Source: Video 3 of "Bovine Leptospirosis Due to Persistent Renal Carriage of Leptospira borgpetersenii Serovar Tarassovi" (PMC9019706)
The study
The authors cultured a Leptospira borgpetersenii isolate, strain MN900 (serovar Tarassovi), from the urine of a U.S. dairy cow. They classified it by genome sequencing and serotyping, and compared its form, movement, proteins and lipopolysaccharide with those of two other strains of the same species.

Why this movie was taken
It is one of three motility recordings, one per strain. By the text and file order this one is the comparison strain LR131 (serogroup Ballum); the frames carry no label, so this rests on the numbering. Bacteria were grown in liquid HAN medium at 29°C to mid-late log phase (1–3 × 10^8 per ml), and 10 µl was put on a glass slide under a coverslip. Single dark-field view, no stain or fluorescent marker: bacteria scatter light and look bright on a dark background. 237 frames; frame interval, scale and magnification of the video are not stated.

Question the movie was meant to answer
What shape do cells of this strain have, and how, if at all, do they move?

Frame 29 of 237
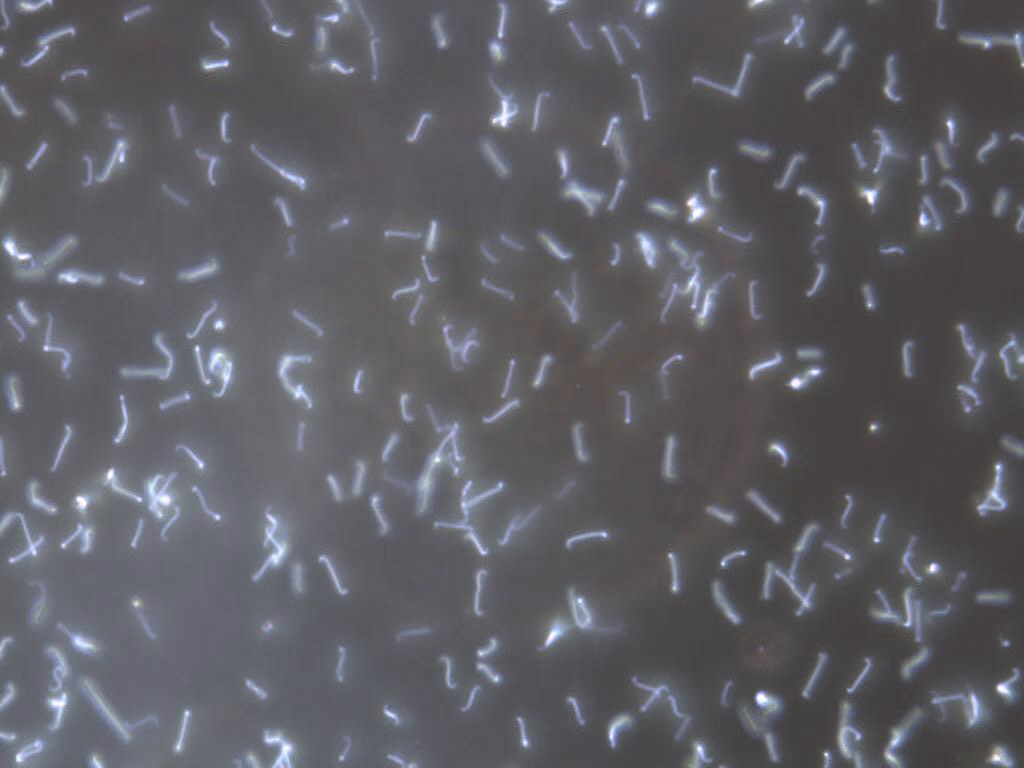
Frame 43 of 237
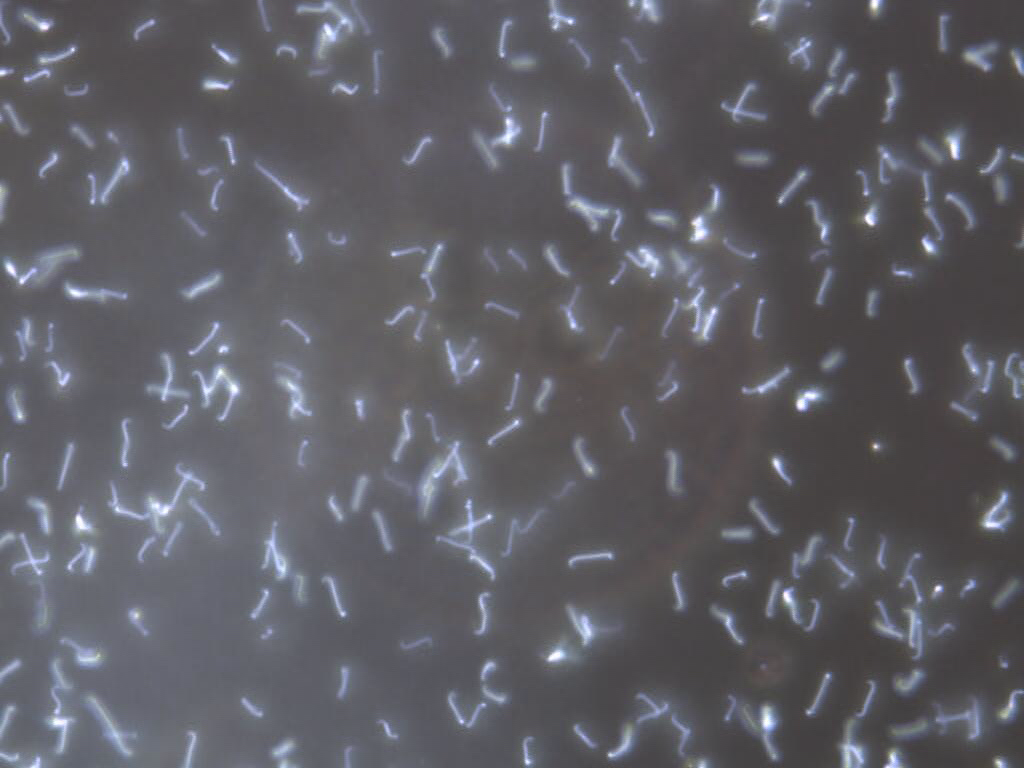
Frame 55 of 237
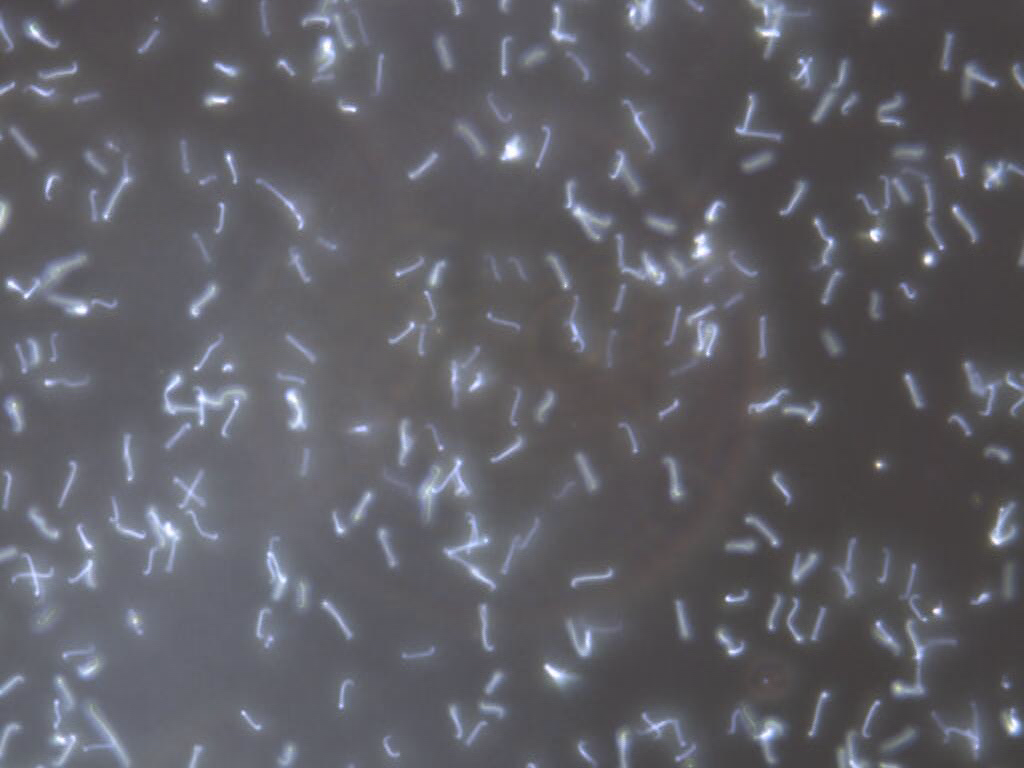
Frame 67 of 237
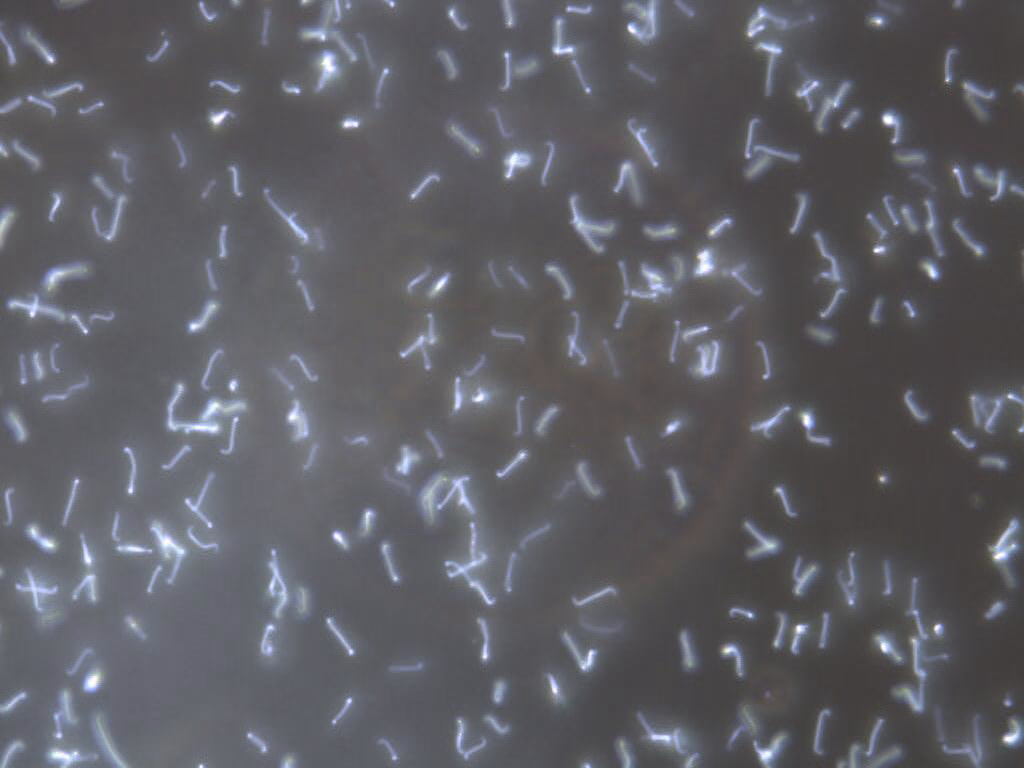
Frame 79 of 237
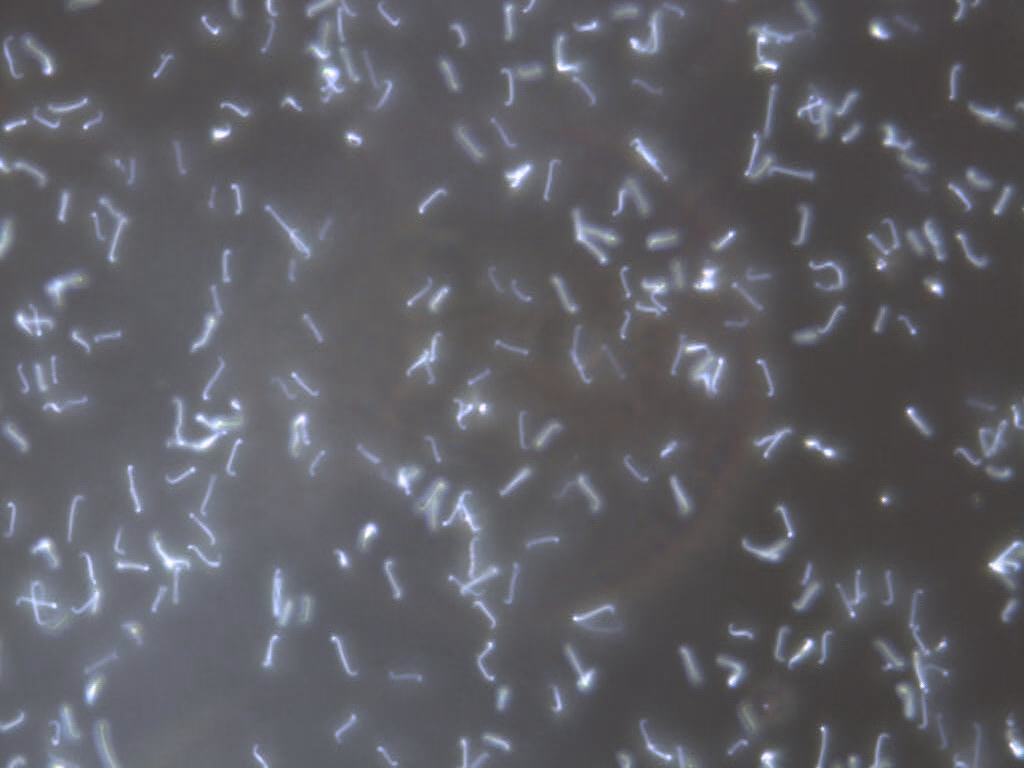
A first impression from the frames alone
A swimmer turns through well over half a circle in one sense, and swimmers may curve in opposite senses at different depths. The hazy rod does more than a U-turn. Its axis goes from horizontal through upright and back to horizontal, then tilts again by about frame 88 and is close to upright by about frames 122-134, always rotating counter-clockwise. Its heading goes sideways, upstream, back and then downstream. The drift-crossing swimmer also bends counter-clockwise, while the faint early swimmer goes from horizontal to upright clockwise. The clockwise swimmer is thin and faint, and the counter-clockwise ones are broader and hazier, so they may lie on opposite sides of the focal plane. Rotating bacteria near a surface are known to curve with a fixed handedness, which reverses in this view when the opposite glass is the nearer one. Applying that here is a guess from three cells. Rotational diffusion, local shear or a fixed body bend could also turn them.

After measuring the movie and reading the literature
Swimming Leptospira tend to curve oppositely by depth
In one movie, 31 of 39 swimming tracks of corkscrew-shaped Leptospira with one out-of-focus colour turned counter-clockwise and 27 of 40 with the opposite colour turned clockwise, which suggests, but does not prove, that the nearest glass surface steers them.

A corkscrew-shaped swimmer near glass feels more drag on its near side. If its parts roll unequally this can bend its path, and near the opposite glass the path should appear to bend the other way. The first reader guessed at this from three cells. The turns are real, and the depth pattern holds in a larger count from the same movie; the cause is untested and the pattern has not clearly repeated elsewhere.

The hazy rod turns about 270 degrees counter-clockwise in about 110 frames, in bursts of up to 8 degrees per tick. The drift-crossing cell also turns counter-clockwise, the faint one clockwise.

The movie offers an indirect depth gauge. Fluid drifts past a few lab-stationary cells. Flow is fastest for cells of middle blue/red colour and slower at both extremes, clearly at one end and weakly at the other. The simplest inference is that the extremes lie towards opposite glasses. The hazy and faint cells sit on opposite sides, 1.24 and 1.66.

Of 101 swimmers crossing the drift, 31 of 39 on the low-colour side turned counter-clockwise and 27 of 40 on the high side clockwise (rho -0.45, p=3e-6). A looser set showed the same in each half of the field and movie and without the nominated tracks. Cells that never swam showed no such relation (rho +0.07, 114 tracks), so the reader's refutation test was not met.

Plain upstream turning by shear fails, since most right-going cells on the high side turn downstream (19 of 25). Yet left-going cells there show no bias (4 to 5), so shear acting on a chiral body may contribute. Other points against a simple wall effect: 21 of 79 swimmers turn the other way, cells at middle colour already turn counter-clockwise (14 to 5), and single-cell histories are mixed.

Video_2 gives a weak same-sign trend (43 tracks, p=0.06) that vanishes at lower speed cut-offs; Video_1 has five usable tracks. Height, scale, frame rate, mirror state and glass identity are unknown.

The source passages and Figure 6 show shape and motility only by eye. Wall-set circling is known in H. pylori and, from an abstract, E. coli. No spirochete case turned up in the searches. I call it a new case of a known kind: the depth bias is seen in one movie, the wall torque is a 65% inference, and stopped flow with calibrated depth would settle it.

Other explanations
(a) Shear effects, 20%. FOR: flow is present; left-going cells on the high side are unbiased (4/5). AGAINST: plain upstream turning would be CCW for right-going and CW for left-going cells at every depth, but right-going cells at B/R>1.6 are 6 CCW/19 CW and left-going cells at B/R<1.3 are 11 CCW/4 CW. Chirality-dependent reorientation in shear would appear as a depth-by-heading term: +0.26 [-0.08, +0.58], not significant but not excluded.
(b) Rotational diffusion, 5%. FOR: never-swimming cells turn at broadly similar absolute rates, so it may make much of any one path. AGAINST: it has no sign; never-swimmers have no depth bias (114 tracks).
(c) In-plane shear, under 1%. Drift differs only 1.10 to 1.26 px/frame across the field, a few degrees per 100 frames.
(d) Fixed body bend or self-turning, 4%. FOR: bursts in the hazy rod; turning at middle colours. AGAINST: a bend would not change sense with depth.
(e) Merged shapes or a colour artefact, 5%. FOR: some loose-filter 'swimmers' were merged blobs. AGAINST: a stability filter left the result unchanged and the same colour measure is null in slow cells. One slow group (B/R<1.3) had a small CW mean, -0.27 +/- 0.12 deg/tick, opposite to swimmers, with equal counts 62/64.

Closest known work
Nearest opened: PMC7834020 (passages). Helicobacter pylori near glass swims in circles from unequal drag at the wall; sense depends on swimming mode. Same: wall-set circling. Differs: external polar flagella, one surface, tracks directly seen. Left as new here: an opposite turning bias on two sides of the focal plane in a spirochete.
PMC4438609 (abstract only): E. coli circles near surfaces, sense depending on the surface.
PMC8837006 (opened): Leptospira motility review; hook/spiral ends, rotation without travel, crawling; no depth-dependent turning in the sections read.
PMC7434897 (passages): Leptospira reversals and force; no circling in the passages.
PMC7419657 (passages): Leptospira crawling on cells; no handedness in the passages.
PMC7065911 (passages): Leptospira flagellar sheath; its trajectories are of filaments.
No spirochete report was found in 8 searches of openly licensed titles and abstracts; paywalled work was not searched.

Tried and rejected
First test, whole-track fit of swim speed plus flow: 23 swimmers, rho -0.35, p=0.10, not significant. It was replaced by windows of cross-flow motion, which do not confuse depth-dependent drift with swimming; that choice came after seeing the first result. Loose windows included merged blobs, so a stability filter was added. Cut-offs were varied and all reported: loose rho -0.29 to -0.53, strict -0.33 to -0.53.
Brightness and width cannot give the sign of depth.
Video_2 regression: depth term +0.61 [0.03, 1.18] at 0.45 but +0.06 [-0.19, 0.44] at 0.35; its pooled CW excess (29 of 43) is not counted as a repeat, as its depth scale was not validated.
Plain upstream turning and in-plane shear were rejected as main causes.

